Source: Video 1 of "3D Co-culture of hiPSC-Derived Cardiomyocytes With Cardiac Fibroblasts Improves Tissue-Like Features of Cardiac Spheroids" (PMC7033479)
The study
The authors grow human iPSC-derived cardiomyocytes, with or without human cardiac fibroblasts, as flat cultures or spheroids, and compare structure, gene expression, electrical activity and beating. Beating is measured from video with the ImageJ macro Musclemotion.

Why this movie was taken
It belongs to the authors' check of that software, using freshly isolated adult rat ventricular cardiomyocytes under electrical stimulation rather than the human cells. No fluorescent marker is described; the image is transmitted light. The general video method is a modified GoPro camera at 240 frames per second on an inverted microscope with a 10× phase contrast lens, at 37 °C; field pacing used 10 V bipolar pulses of 4 ms. Whether all these settings apply here is not stated. Two panels sit side by side and appear to show the same cell; they may differ in pacing frequency or timing, but no label says so. Pacing frequency, playback speed and scale are not given.

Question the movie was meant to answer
How does the cell's motion over time relate to the electrical stimulation, and does it differ between the panels?

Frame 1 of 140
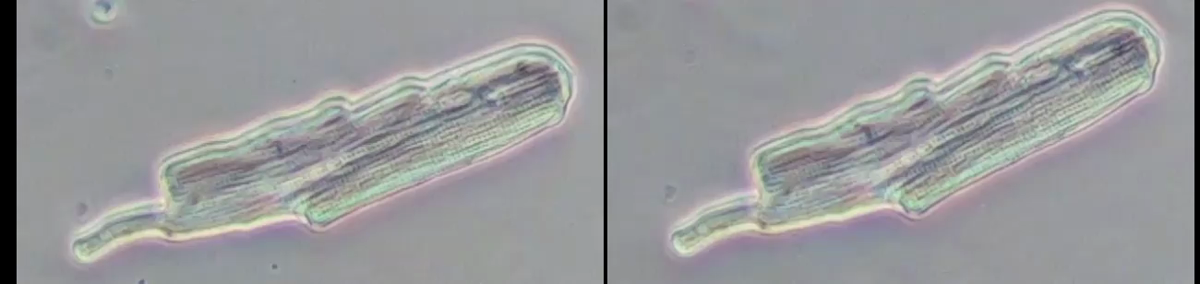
This rod-shaped adult rat ventricular cardiomyocyte is a self-contained contractile unit, and here it is most likely resting between beats. Its interior is packed with myofibrils running end to end, and the fine cross-striations near the blunt end are their sarcomeres in register, made visible by differences in refractive index. The stepped outline and the narrow extension at the opposite end probably mark where intercalated discs once joined it to neighbours before enzymatic isolation.

In such cells, a field pulse depolarises the membrane, and T-tubules carry the action potential inward. L-type channels admit a little calcium, which opens ryanodine receptors on the sarcoplasmic reticulum. The released calcium binds troponin C and lets myosin pull on actin, so the cell shortens along its axis. SERCA and the sodium-calcium exchanger then clear calcium, and it re-lengthens.

With no neighbours attached, each twitch should follow the stimulus directly, which makes this cell a clean test for motion-tracking software. The elongated shape, clear striations and smooth, unblebbed edge argue for a viable cell that is not in hypercontracture. Both panels show nearly the same outline, so no difference in contraction is evident yet; one frame cannot prove diastole or reveal the pacing rate.

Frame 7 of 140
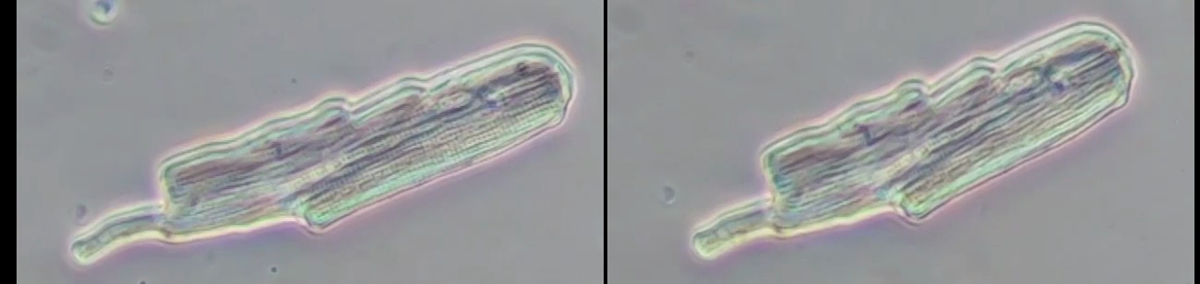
The cell in the right-hand panel finishes relaxing from an earlier beat and then begins a twitch. It eases outward by about 1% through frame 5, ever more slowly, so frame 1 caught late relaxation rather than full rest. It then starts shortening at frame 6 and is roughly a tenth shorter by frame 7. The blunt end and the narrow extension both draw inward, while the stepped edge near mid-cell hardly moves, so the cell is pulling toward its own middle rather than drifting.

Both ends start moving together, which fits an action potential releasing calcium almost synchronously along the cell; a spontaneous calcium wave would more likely make contraction travel from one end. Cross-bridges are probably now sliding the filaments and shortening the sarcomeres in series. The striations fade near the blunt end, perhaps from closer spacing, but motion blur could do the same.

The left-hand cell stays at resting length, so the panels differ in beat timing. That could mean different pacing rates or just offset recordings; the stimulus itself is not visible.

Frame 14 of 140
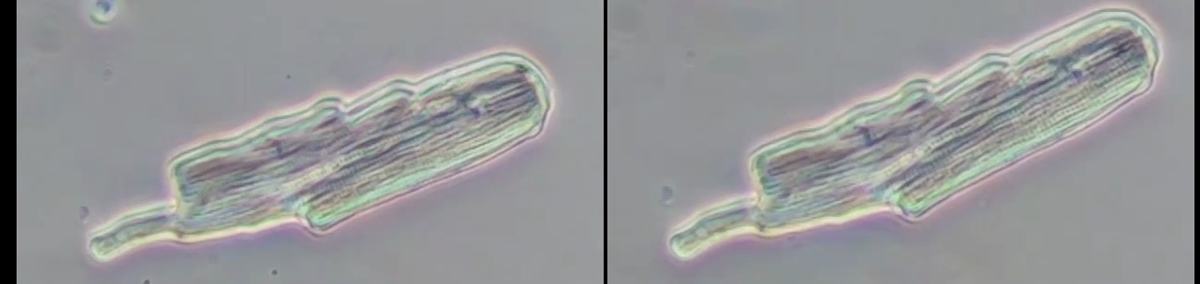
The right-hand cell completes its twitch and eases back almost to rest, while the left-hand cell starts its own. On the right, shortening slows and peaks around frame 9, at about 13% below its own resting length. By frame 11 both ends are moving outward, quickly at first and then more slowly, leaving the cell within about 1% of rest by frame 14. Falling calcium, mainly through SERCA in rat, is probably letting cross-bridges detach. With nothing outside stretching the cell, compressed titin and microtubules probably supply the recoil.

Striations stay faint at peak, when motion is slowest, yet reappear by frame 12 during rapid re-lengthening. That weakens my motion-blur explanation and favours closer sarcomere spacing, or a thickened cell shifting out of focus.

The left-hand cell stays still through frame 13, then draws in both ends at frame 14, about eight frames after the right began. One beat each cannot separate different pacing rates from offset timing.

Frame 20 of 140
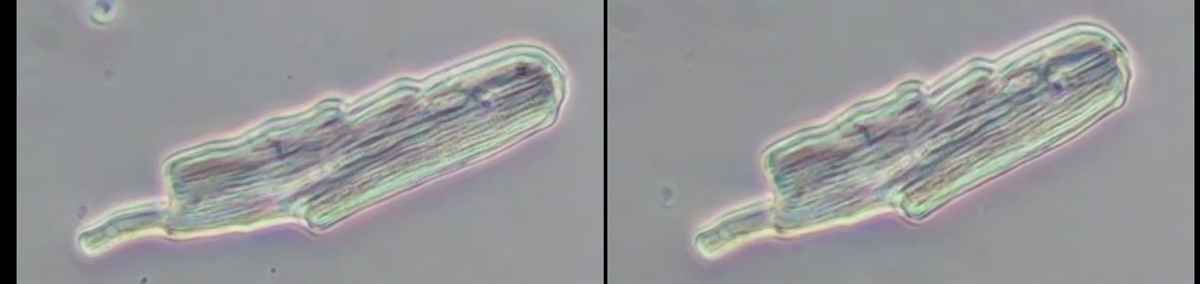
The right-hand cell starts its second beat while the left-hand cell peaks and relaxes. The right-hand cell rests at full length through frame 18, then draws in both ends at frame 19 and is about 11% shorter by frame 20. Its onsets are thus 13 frames apart, with a diastolic pause in which SERCA has probably refilled the sarcoplasmic reticulum and ryanodine receptors have recovered from refractoriness.

The left-hand cell is shortest around frames 16 to 17, re-lengthens quickly at 19, and is near resting length by 20. Its amplitude and time to peak resemble the right-hand cell's first beat, suggesting similar calcium release and cross-bridge cycling. Striations reappear near its blunt end as it extends, again linking their loss to the shortened state.

A simple offset now looks less likely: the left-hand cell rested for 13 frames before its twitch, leaving no room for an earlier one 13 frames before. Slower pacing fits, unless stimulation there had only just started. A left-hand twitch near frame 27 would argue for equal rates.

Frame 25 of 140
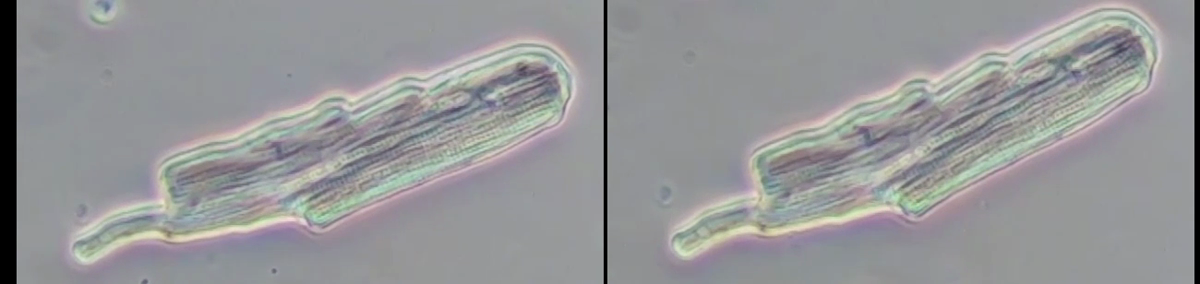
The right-hand cell finishes contracting and mostly relaxes, closely repeating its first beat. It is shortest at frames 21 to 22, about 13 to 14% below its own resting length, and this peak again comes about 13 frames after the last. Equal depth and timing suggest that the sarcoplasmic reticulum refilled enough in the pause to release a similar calcium load, with no clear sign of alternans over these two beats.

Relaxation starts slowly at frame 23, then speeds up through 24 and 25, leaving the cell within about 1% of rest. Probably cross-bridges still resist recoil until calcium falls far enough for most to detach. A dark speck that emerges at the blunt end as the cell edge retreats stays in one place, so it is probably a mark on the dish or optics rather than a fold of sarcolemma. Cross-striations return only at 25.

The left-hand cell settles close to full length by about frame 22 and stays in diastole, its striations sharp. Whether it beats near frame 27 is still the test of its rate.

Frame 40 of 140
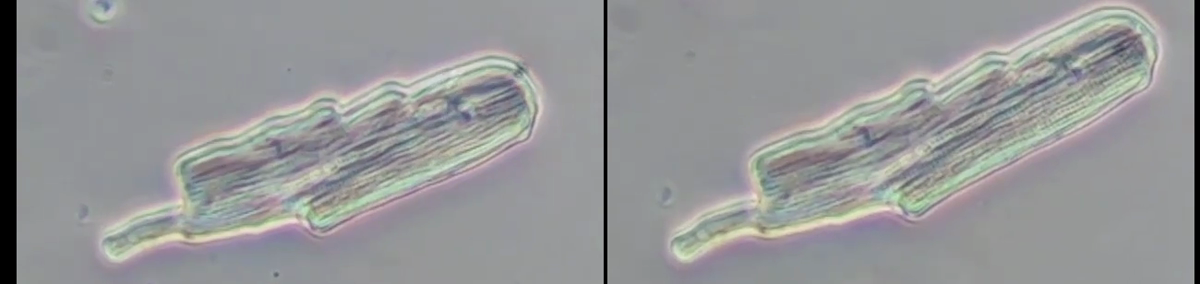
The left-hand cell has now begun its second twitch, and its long wait settles the earlier test: it beats about half as often as the right-hand cell. It stays at full length through frame 37, with no beat near 27, then draws in both ends to roughly 13% shorter by frame 40, putting onset about 24 to 25 frames after its last. The right-hand cell meanwhile completes a third beat, just starting at frame 30, deeply shortened at 33 and nearly re-lengthened by 37, an interval of about 12 frames.

The simplest reading is a doubled pacing rate on the right, although equal pacing with the left-hand cell responding to every second pulse would look the same, since the stimulus is not visible.

The slower rate mainly prolongs diastole, leaving twitch depth and speed much alike. The left-hand cell's striations fade as it shortens, as they do on the right, so their loss belongs to the shortened state at either rate.

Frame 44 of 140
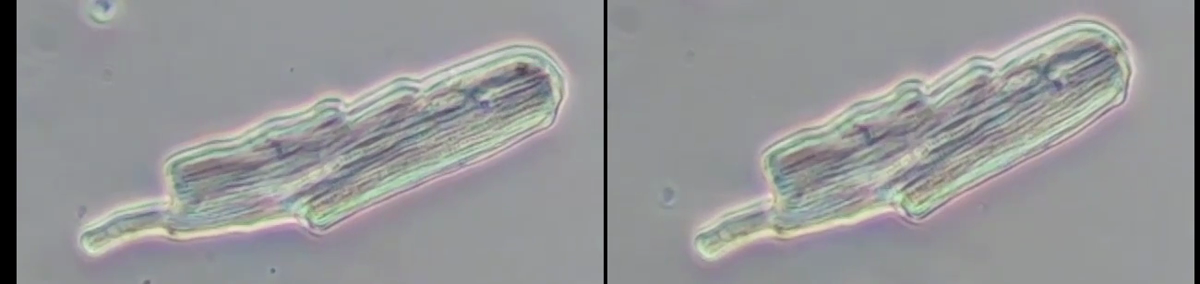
The two cells swap phases: the left-hand cell relaxes while the right-hand cell starts its fourth beat. The left-hand cell stays fully shortened through frames 40 to 42, about 13% below resting length. It then re-lengthens quickly from both ends, to within about 4% of rest at 44, with fine striations starting to return near the blunt end. That brief plateau before rapid recoil probably marks cross-bridges holding tension until SERCA has lowered calcium enough for detachment.

The right-hand cell rests, striations clear, until frame 42, then shortens by about 6% at 43 and 11% at 44. Its onset again follows the left-hand cell's by about five frames, as at 14 and 19, so two right-hand cycles match one on the left. This strengthens the two-to-one ratio but still cannot exclude missed pulses.

The dark speck at the left-hand blunt end stays put as the cell edge slides past it, so it too is probably a fixed mark rather than part of the cell.

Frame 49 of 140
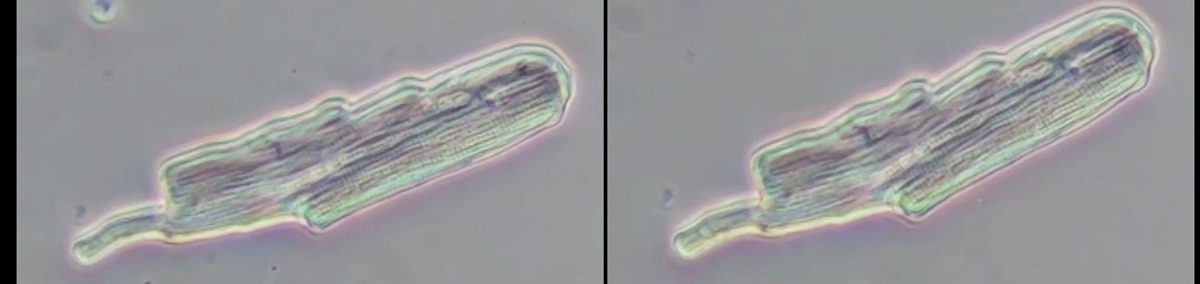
The right-hand cell peaks and largely relaxes in its fourth beat, while the left-hand cell eases into diastole. On the right, both ends stop drawing in at frames 45 to 47, about 13 to 14% below its own resting length, then move outward at 48 and further at 49, leaving it less than 2% short. A moment of the recording seems to be missing just before 49, so that last step looks faster than it was. Depth and timing match its earlier beats, so the shorter diastole still seems long enough for SERCA to reload the sarcoplasmic reticulum, with no sign of alternans or fading contraction.

Cross-striations are absent through 48 and visible at 49, as soon as the cell is long again, which again links their visibility to sarcomere length or cell thickness.

The left-hand cell re-lengthens most of its last few percent by about frame 46 and stays quiet, probably as residual calcium is cleared and passive recoil finishes.

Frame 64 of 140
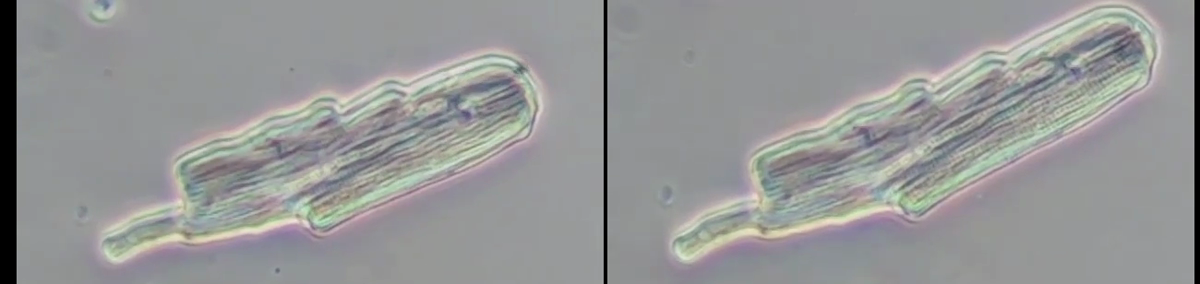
The right-hand cell completes a fifth beat, and the left-hand cell then starts its third. The right-hand cell is still resting at 54, deeply shortened at 57, re-lengthening by 59 and almost fully extended by 61. The left-hand cell stays in diastole through 61 and is about 13% shorter at 64, close to its previous peak. Its onset thus falls again roughly 24 frames after the last, supporting the two-to-one ratio, though missed pulses remain possible.

In the left-hand cell, an internal dark body between mid-cell and the blunt end moves inward less far than the end itself, as expected if sarcomeres shorten along the whole length. The speck at that end stays put, supporting the view that it is not cell structure.

The right-hand cell shortens by 13 to 14% of its own resting length, the same as the left-hand cell, so faster beating shows no clear cost in depth. Similar calcium release at both rates would explain this, though calcium is not imaged.

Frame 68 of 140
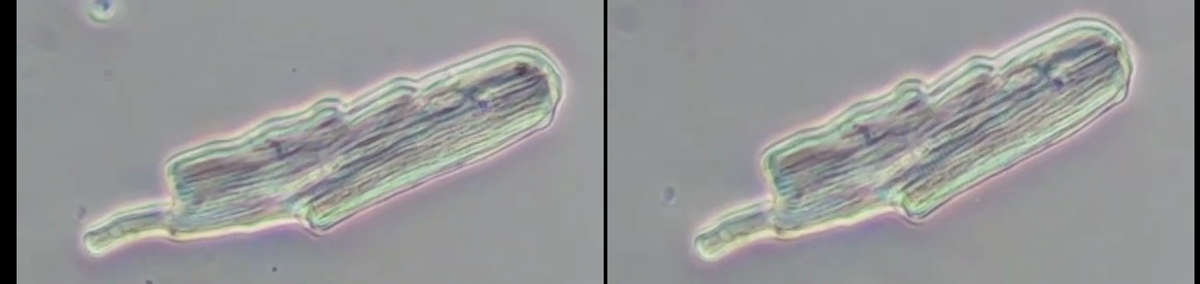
The two cells swap phases again: the left-hand cell relaxes from its third beat as the right-hand cell starts its sixth. The left-hand cell holds its shortened state through frame 66, then both ends slide outward at 67 and 68, recovering nearly two-thirds of the shortening and leaving it about 5% short. An internal dark body moves outward about three-quarters as far as the blunt end, so recoil is spread along the cell, as expected if sarcomeres lengthen throughout. Cross-bridges are probably letting go as SERCA lowers calcium, leaving passive elasticity to extend the cell.

The right-hand cell rests with sharp striations through 66, shortens slightly at 67 and is about 10% shorter at 68, its striations fading. That onset comes about 12 frames after the last.

This sequence nearly repeats frames 40 to 44, so the two-to-one rhythm stays locked. Such regularity favours stimulus-driven beats over spontaneous calcium release, though it still cannot separate doubled pacing from missed pulses on the left.

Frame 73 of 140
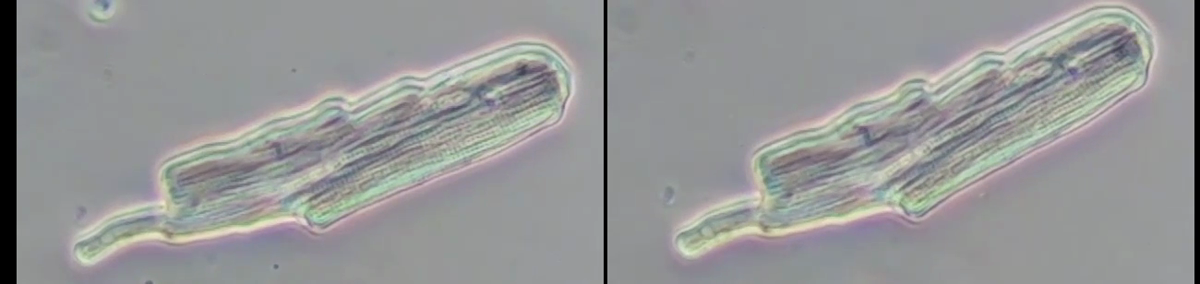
The right-hand cell completes its sixth beat while the left-hand cell settles into diastole. On the right, both ends draw in until the cell is shortest at frames 70 to 71, about 13 to 14% below its own resting length. It re-lengthens modestly at 72 and by much more at 73, partly because a moment of the recording seems to be missing between them, and is then about 2% short of rest. Depth and timing still match earlier beats, so each shortened diastole is probably enough to reload the sarcoplasmic reticulum.

The cell has nearly the same length at 68, while contracting, and at 72, while relaxing. The internal dark body near the blunt end also returns to the same place, and striations are faint both times. The myofibrils and the organelles between them thus deform reversibly together, and striation visibility follows length rather than direction of movement. Striations return at 73 as the sarcomeres extend.

The left-hand cell is within about 2% of rest by 70 and creeps through the remainder over the next few frames with clear striations, as expected while passive recoil and calcium clearance finish.

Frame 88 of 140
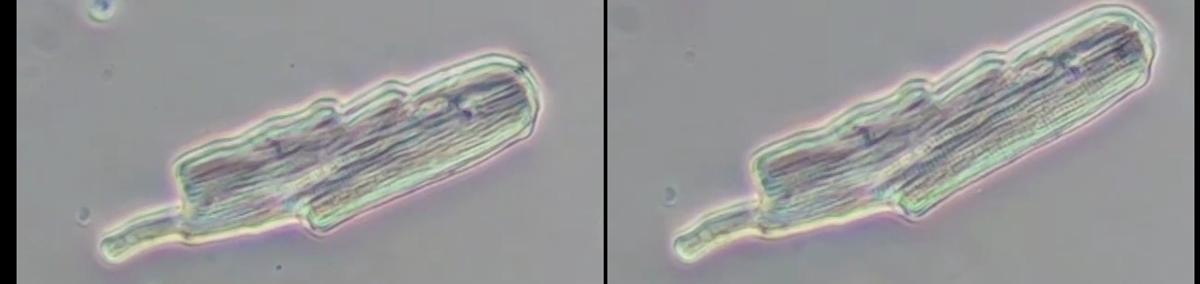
The right-hand cell fits in a complete seventh beat while the left-hand cell rests, and the left-hand cell then fires its fourth. The right-hand cell is still at full length at frame 78, about 13% shorter at 81 and 83, nearly re-lengthened by 85 and within about 1% of rest by 88, again roughly 12 frames after its last beat.

The left-hand cell stays still through 85, its striations sharp, then is about 11 to 12% shorter at 88, keeping its roughly 24-frame interval. Near the midpoint, around 75, it shows no partial twitch. Slower pacing fits, but a pulse that failed to trigger an all-or-none action potential would look the same.

The internal dark body again moves about three-quarters as far as the blunt end, as it did during recoil, so shortening and re-lengthening are similarly shared along the cell. The longer pause brings no clear gain in depth; in rat myocytes the sarcoplasmic reticulum generally retains calcium well through rest, which may explain the similar twitches.

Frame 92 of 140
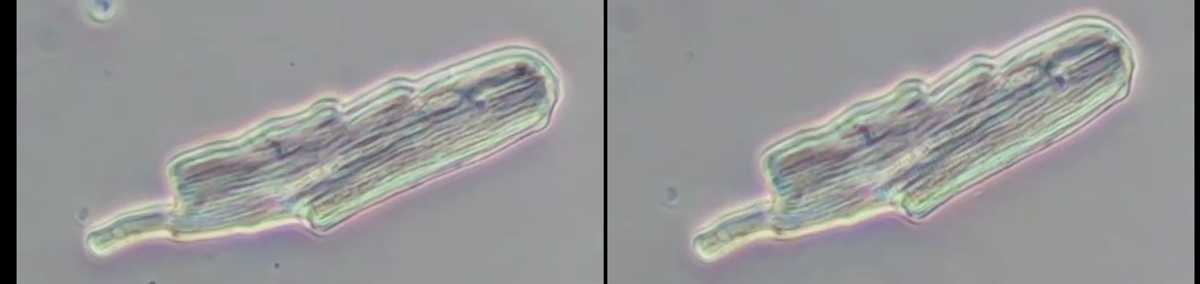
The left-hand cell lets go of its fourth twitch just as the right-hand cell fires its eighth. On the left, the ends creep in slightly further after 88, to about 13 to 14% short at 89 to 90. They give way a little at 91, then spring outward together at 92, leaving the cell about 5 to 6% short. Falling calcium probably detaches cross-bridges slowly at first, then faster as fewer attached heads keep the thin filaments switched on.

The right-hand cell rests through 91, striations crisp, then shortens by about 9% within one frame, the ends moving inward by similar amounts as the striations fade. That abrupt, two-ended start again fits near-synchronous calcium release rather than a travelling wave.

Counting from frame 6, its seven intervals average just over 12 frames, about half the left-hand cell's interval, with no cumulative drift. Such even spacing supports external pacing, though the pulses themselves remain unseen.

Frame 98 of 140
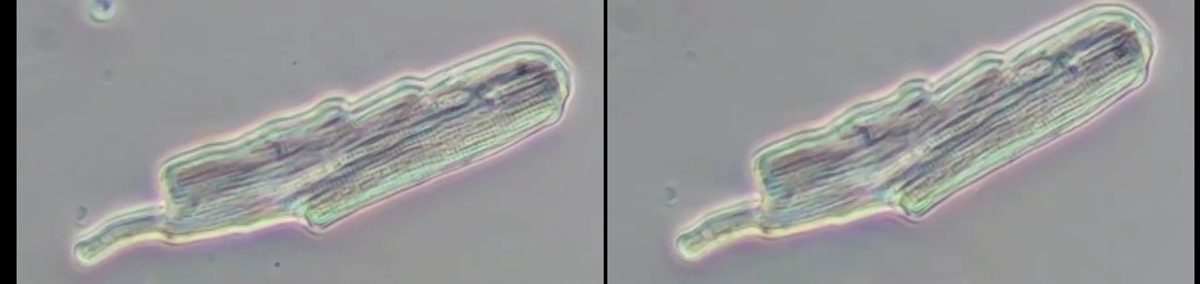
The right-hand cell completes its eighth beat, active for about half its 12-frame cycle, while the left-hand cell finishes re-lengthening. On the right, shortening slows after the abrupt start and peaks around frames 94 to 95, at about 13 to 14% below rest. Both ends give way slightly at 96 and the cell is nearly long again at 97, but a moment of the recording seems to be missing between them. Beats that avoid such gaps re-lengthen at most about two-thirds as fast as the cell shortens at its steepest, as expected if calcium release is abrupt while SERCA uptake and cross-bridge detachment take longer. Striations are back at 97, once extension is nearly complete.

The left-hand cell regains most of its remaining 5 to 6% by 93 and is almost still from about 96. The right-hand cell is still creeping outward at 98, about 1% short. Its resting length before this beat was also about 1% below that at the start of the movie, whereas the left-hand cell's has held. The faster-beating cell may therefore be keeping a trace of diastolic tension, perhaps from slightly raised diastolic calcium, though the change is small.

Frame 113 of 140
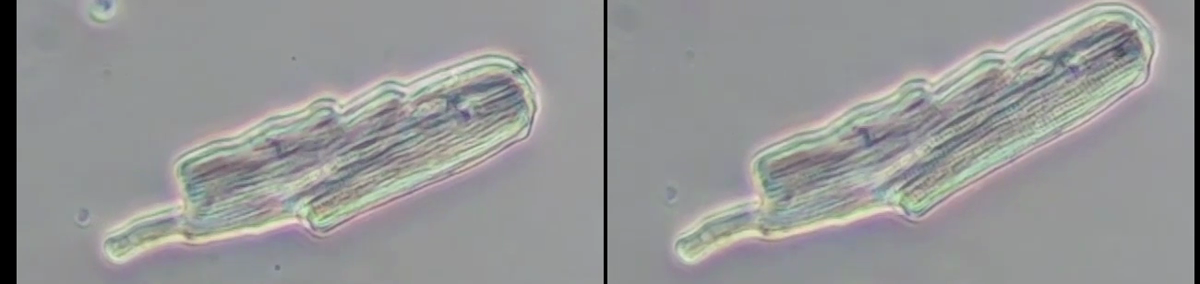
The right-hand cell completes a ninth beat inside the left-hand cell's diastole, and the left-hand cell then starts its fifth. The right-hand cell is near rest at frame 101, about 4% shorter at 103 and 13% at 105. It has partly re-lengthened by 108 and is within 1 to 2% of rest by 111, having begun roughly 11 to 12 frames after its last beat.

The left-hand cell stays extended through 108, is about 8% shorter at 111 and 13% at 113, with both ends moving in by similar amounts. Its interval is still about 24 frames, so the two-to-one rhythm persists.

The left-hand cell's striations are already faint at 111, when it has only partly shortened, so modest shortening or thickening seems enough to hide them. The right-hand cell's longest diastolic length, near 102, remains about 1% below its early value, in the cell body as well as overall, and at 113 it is still easing outward. Some shortening thus persists between its beats, although each twitch is as deep as before. Sarcoplasmic reticulum reloading probably keeps pace, while full relaxation may not.

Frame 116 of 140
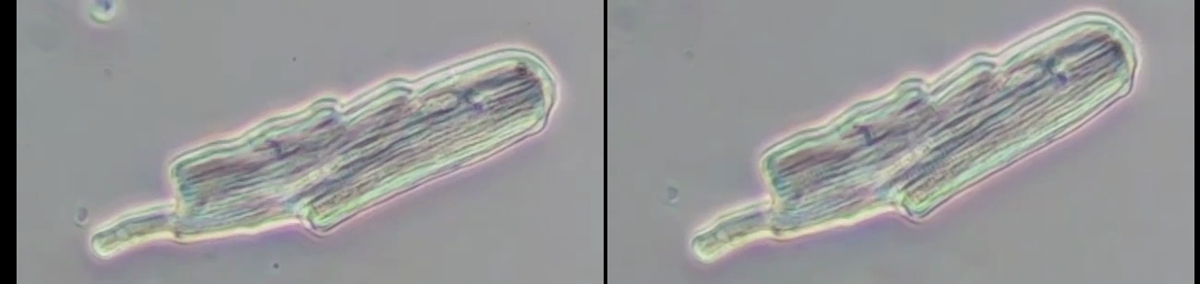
The two cells cross mid-twitch, the left-hand one recoiling from its fifth beat as the right-hand one starts its tenth. The left-hand cell stays fully shortened through 114, gives way slightly at the blunt end at 115, then recovers about half its shortening by 116 as both ends spring outward. The right-hand cell holds at rest through 115, then draws in both ends by about 6 to 7% within one frame.

At 116 both cells are similarly short but moving in opposite directions, so length alone does not reveal activation. In other ventricular myocytes, calcium peaks before shortening does and is already falling during relaxation. Here the right-hand cell is probably near its calcium peak, while the left-hand cell is losing attached cross-bridges.

Cross-striations are indistinct in both, again tracking length rather than direction. The right-hand onset still trails the left-hand one by about five frames, as in earlier paired beats, so neither rhythm has drifted.

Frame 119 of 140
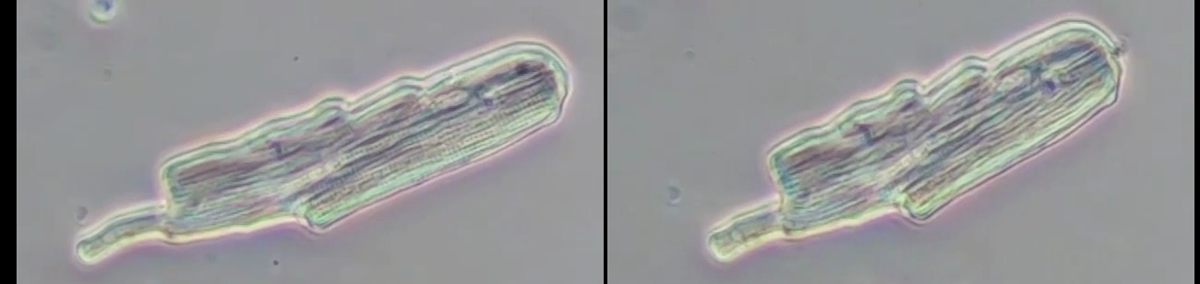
The left-hand cell coasts back to rest from its fifth beat while the right-hand cell completes the shortening of its tenth, and both slow as they near their endpoints. The left-hand cell is about 7% short at 116, 3% at 117 and within about 1% of full length by 119. Its elastic drive probably fades as titin and microtubules approach their unstrained state, while internal viscosity and the last attached cross-bridges slow the final extension.

The right-hand cell, about 7% short at 116, reaches roughly 11% at 117, 13% at 118 and 13 to 14% at 119, its usual depth. With no external load, it probably stops where cross-bridge force, weakening as calcium falls and sarcomeres shorten, balances this internal resistance.

Striations begin to return in the left-hand cell at 117 and are clearer by 118, but stay faint in the right-hand cell throughout. The tenth beat matches earlier ones in depth, so calcium release probably remains steady at the faster rate.

